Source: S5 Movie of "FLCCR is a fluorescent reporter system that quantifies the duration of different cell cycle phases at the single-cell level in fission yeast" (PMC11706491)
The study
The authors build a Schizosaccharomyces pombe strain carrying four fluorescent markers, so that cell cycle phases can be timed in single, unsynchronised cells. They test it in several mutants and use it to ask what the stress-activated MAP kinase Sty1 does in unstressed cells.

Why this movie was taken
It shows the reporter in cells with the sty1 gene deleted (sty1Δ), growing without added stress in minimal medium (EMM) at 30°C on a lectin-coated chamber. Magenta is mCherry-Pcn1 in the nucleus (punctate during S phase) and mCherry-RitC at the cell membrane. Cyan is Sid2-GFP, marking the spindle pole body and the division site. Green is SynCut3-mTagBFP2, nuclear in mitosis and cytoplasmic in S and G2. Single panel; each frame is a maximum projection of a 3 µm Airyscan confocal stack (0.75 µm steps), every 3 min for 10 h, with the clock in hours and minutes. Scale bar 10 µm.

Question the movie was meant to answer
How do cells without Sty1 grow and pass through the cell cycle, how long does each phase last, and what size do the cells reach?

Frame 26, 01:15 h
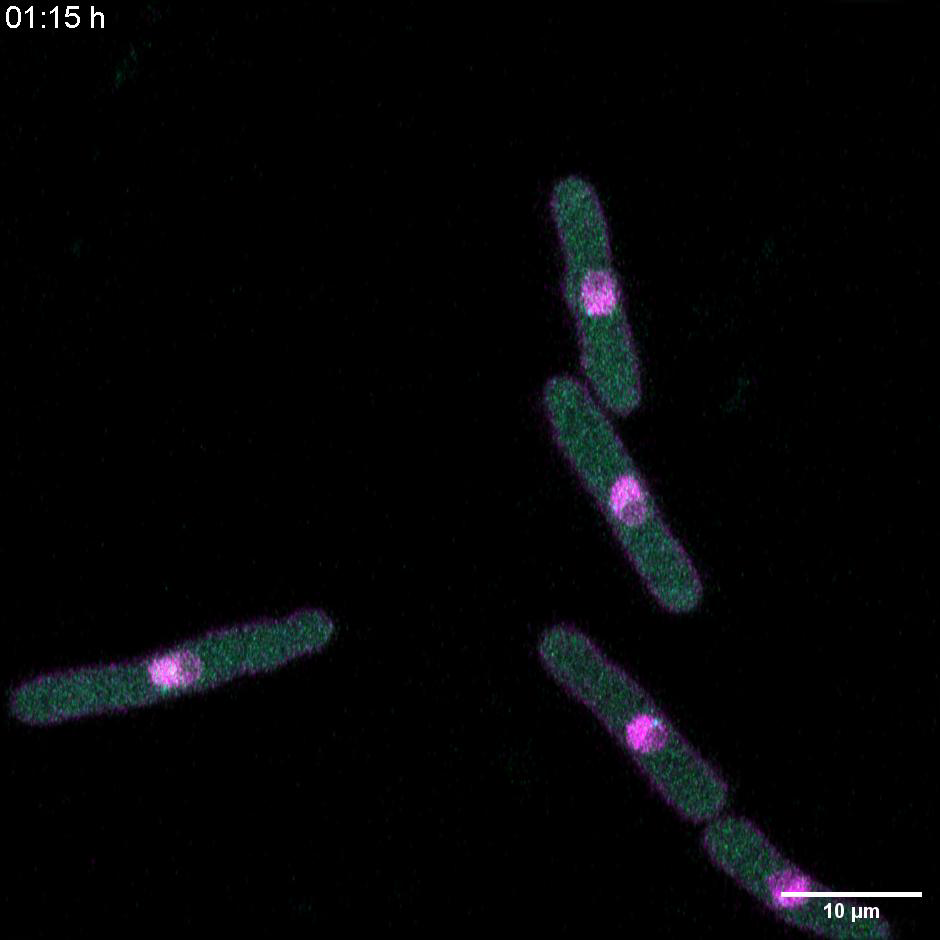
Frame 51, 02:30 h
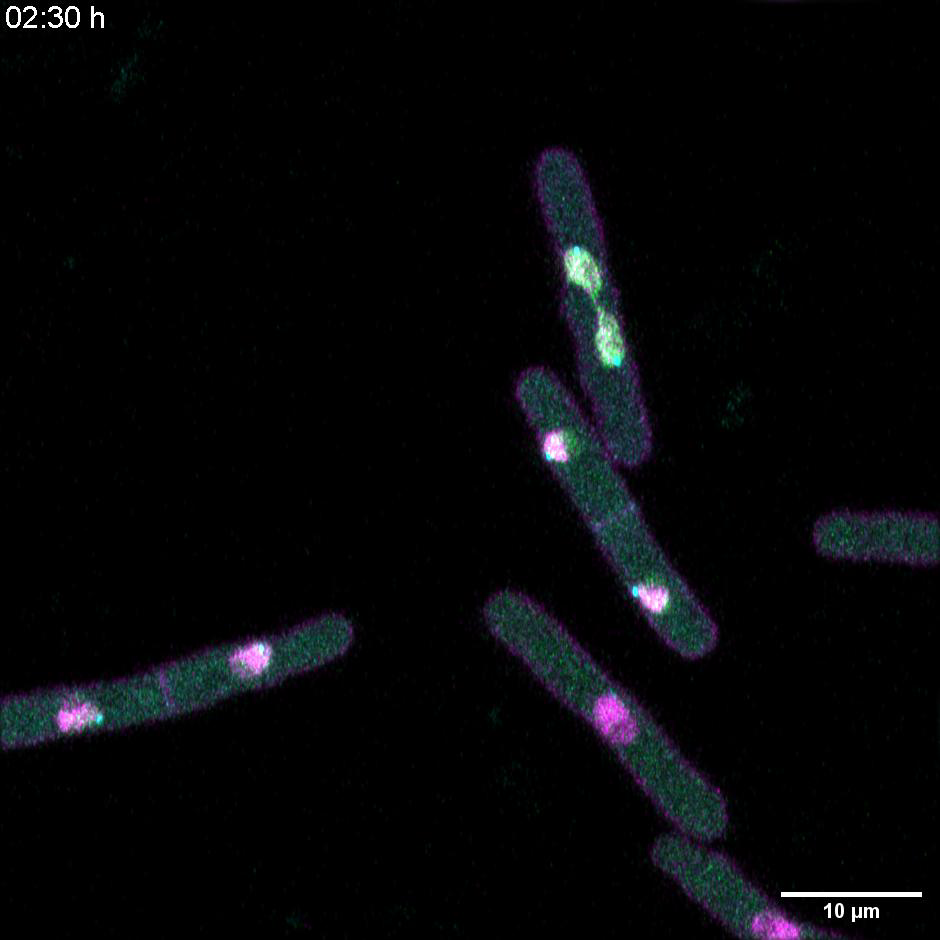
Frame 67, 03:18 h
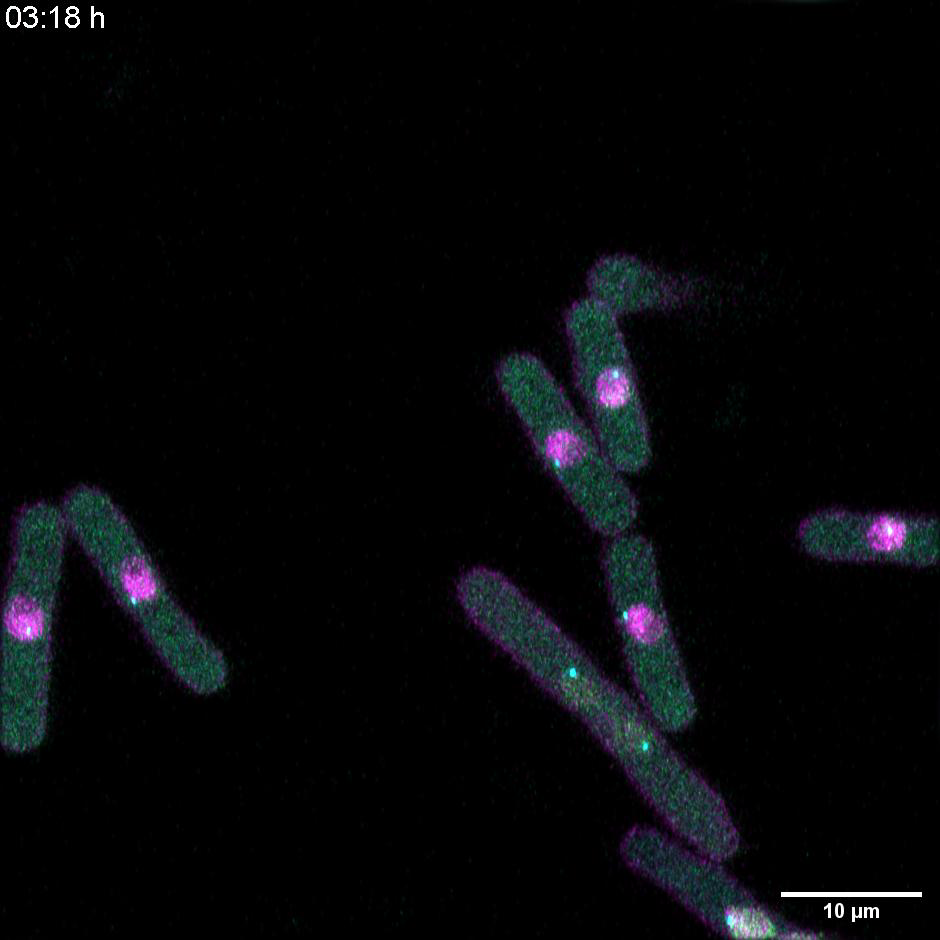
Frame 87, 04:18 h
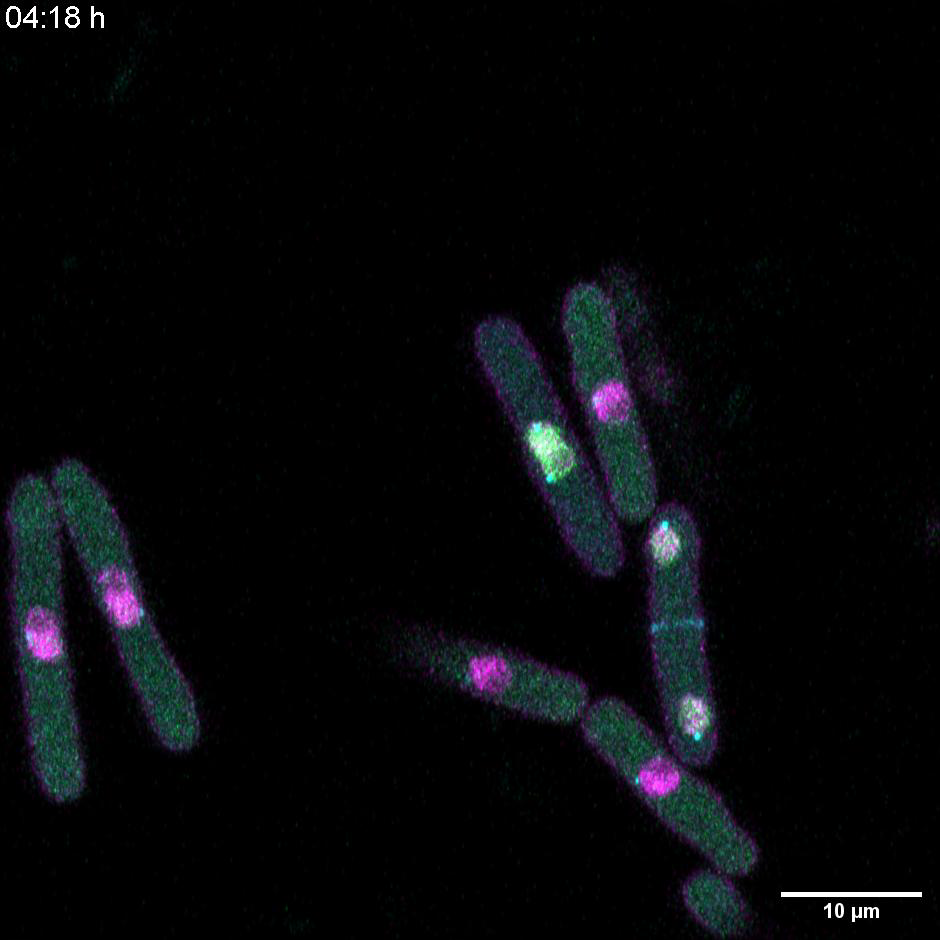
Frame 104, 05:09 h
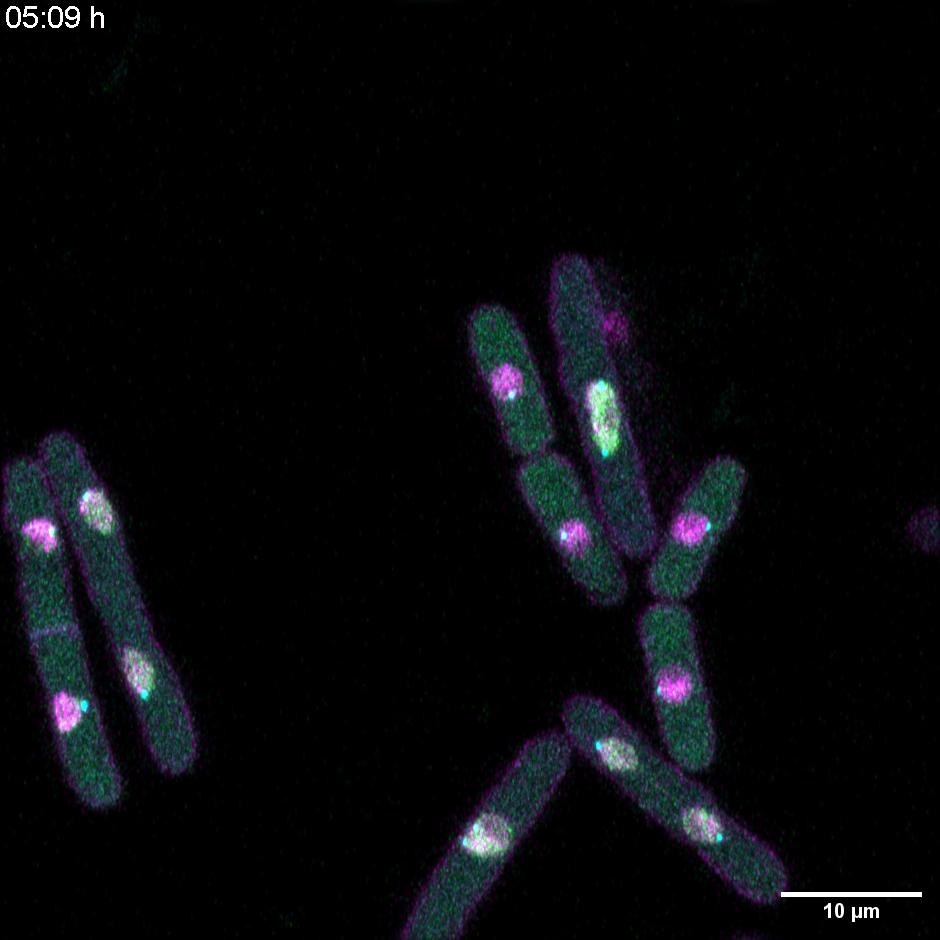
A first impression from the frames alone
Abrupt mitotic loss of nuclear contents that reverses: the nucleus loses about half its Pcn1 in one 3-min interval, then refills. Frames: SynCut3 enters the nucleus at about 03:00. By 03:06 Pcn1 has dropped sharply while the cytoplasm gains mCherry. By 03:18-03:24 only faint material lies beside two bright Sid2 pole bodies, and Pcn1 is concentrated in both daughter nuclei again by 03:39. SynCut3 never reaches the level of other mitotic nuclei. Established: fission yeast mitosis is closed, with envelope opening confined to the pole-body sites and the late spindle midzone. Inference: the permeability barrier failed transiently, so the mitosis became semi-open and then resealed. The gain in the cytoplasm argues against degradation, tilt or bleaching. The background does not mention this behaviour.

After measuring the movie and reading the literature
Some dividing yeast nuclei briefly lose Pcn1
In two dividing fission yeast cells lacking Sty1, a normally nuclear protein spilled into the rest of the cell as the spindle poles separated and returned about 20 to 30 minutes later, although this species divides without opening its nucleus.

Tests first: no envelope marker, inert nuclear protein or summed stack exists for this movie, so whether the envelope opened cannot be decided here.

What is seen is clear. Fission yeast divides inside an essentially closed nucleus (established knowledge), and nearly all mitoses scanned keep Pcn1 nuclear. In the reported sty1Δ cell, as its two Sid2-marked pole bodies separate, the nuclear mCherry peak falls from 188 to 88 in one 3-minute step and then to 68, while the cytoplasm rises from 30 to 37-39 and the projected whole-cell mean stays at 38-42. Membrane, pole bodies and neighbours remain sharp. The cytoplasmic gain argues strongly against degradation, bleaching and tilt. The cell completes anaphase and septation, and Pcn1 is nuclear again by 03:33-03:39.

A scan for mitotic nuclei with low Pcn1 recovered this cell and one more in the same movie (07:57-08:15; peak 180 to 103 to 92, cytoplasm up to 40, then recovery). So there are 2 events among 58 strong mitotic tracks in sty1Δ, where tracks overcount mitoses. Wild type (42), DMSO wild type (30), cdc25-22 (27) and sty1Δ atf1-10D (37) gave none. Inhibited sty1-as gave 2 of 25, a mother and her daughter, but there Pcn1 was already faint in the preceding interphase, so pole insertion did not start it; Pcn1 returned at telophase and then faded again in the daughter.

The interpretation is partly supported. A transient breach at pole separation is the best reading of the two sty1Δ events (about 65%): it fits their timing and speed. Against it, SynCut3 is retained better than Pcn1, most clearly in event 2, and its decline was not compared with a normal anaphase. Continued import against a leak would explain this, but so would release of Pcn1 in particular (about 25%). The return of Pcn1 may owe something to chromatin loading as S phase begins, so resealing is inferred; the cytoplasm's return to baseline supports it in event 1.

A link to Sty1 is weak: few events, one related pair, and none in sty1Δ atf1-10D, which also lacks Sty1. Cause is untested.

Fig 4 and S4 Fig, and the text passages read, do not report it; Fig 5 and S5 Fig were not opened. Nearest paper opened: nuclear-protein leakage in lem2/bqt4 cells. The Cut12 paper, possibly closer, was unavailable. What remains new is the reversible, survivable loss in two sty1Δ mitoses. Test: NLS-GFP with an envelope marker at 10-20 s in sty1Δ, sty1Δ atf1-10D and wild type.

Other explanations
1. Release or export of Pcn1 in particular, envelope intact: about 25%. For: Pcn1 leaves in 3 min while SynCut3 stays partly nuclear; in S14, nuclei poor in Pcn1 still import SynCut3 strongly. Against: green also falls in event 1 with an early cytoplasmic rise, though not compared with a normal anaphase; export would have to be very fast.
2. Focus, tilt, bleaching or clipping: under 5%. Against: cytoplasm rises, cell stays sharp, neighbours bright, full recovery. Real tilt looks different. The first S14 cell is itself tilted, so its faintness is partly focus.
3. Degradation and resynthesis: about 1%; cytoplasmic gain contradicts it.
4. As a cause rather than a mechanism, long cell size alone: about 10%. cdc25-22 gave 0 in 27 strong mitotic tracks, and event 2 was about 22 um.
5. As a cause, light damage or tagging: not excluded; same-reporter WT movies gave 0 in 72 tracks (S1 42, S7 30).

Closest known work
Nearest opened: PMC11253665 (passages read). GFP-GST-NLS leaks into the cytoplasm on lem2 shut-off in bqt4Δ, read as envelope rupture. Same: nuclear protein found in the cytoplasm of S. pombe. Differs: lethal engineered background; the passages read do not tie leakage to pole separation or show recovery.
Also opened: PMC5981266 (review, passages): cut11, cut12, brr6 mutants fail pole-body insertion. Same stage; returned passages do not describe leakage. PMC5584178: only the citation to Tallada 2009 was returned.
Not openable: PMC2711587 (Tallada 2009). From memory only, it reports release of an NLS reporter on mitotic commitment in cut12 mutants with later recovery; a lead, and if right the closest match.
Abstracts or openings only: PMC4735346, PMC7712896 (meiotic virtual envelope breakdown), PMC13169360 (Alx1 at a mitotic envelope hole), PMC12440626 (Cdc13 export before mitosis, precedent for selective export).
Left as new: 2 survivable, reversible mitotic Pcn1 losses in a sty1Δ movie without an engineered envelope defect. One search on Sty1 and envelope integrity returned none.

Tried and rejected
- First cell mask merged touching cells; replaced by straightened axis profiles.
- Red/green ratio was swamped by cytoplasm; one scan gave no output; nucleus-to-ring contrast recovers the target and found event 2.
- Lower-right mitosis near 08:00 in the main movie keeps Pcn1: rejected.
- S1 f135-137, f188; S6 f185, f194-198: tilted, defocused or upright. S7 long track and f126-129: tracking into interphase and focus loss.
- Not inspected by eye: single-frame flags in the main movie (f159, f173, f200) and S6 (f167, f184).
- Spot separations at f58-60 and f72-74 are noise, not used.
- Not done: interphase-only leakage scan; full lineage tracing; whole-cell mCherry in S14; SynCut3 decline in a normal cell. That events 1 and 2 belong to different founders is judged from their positions in the sheets.

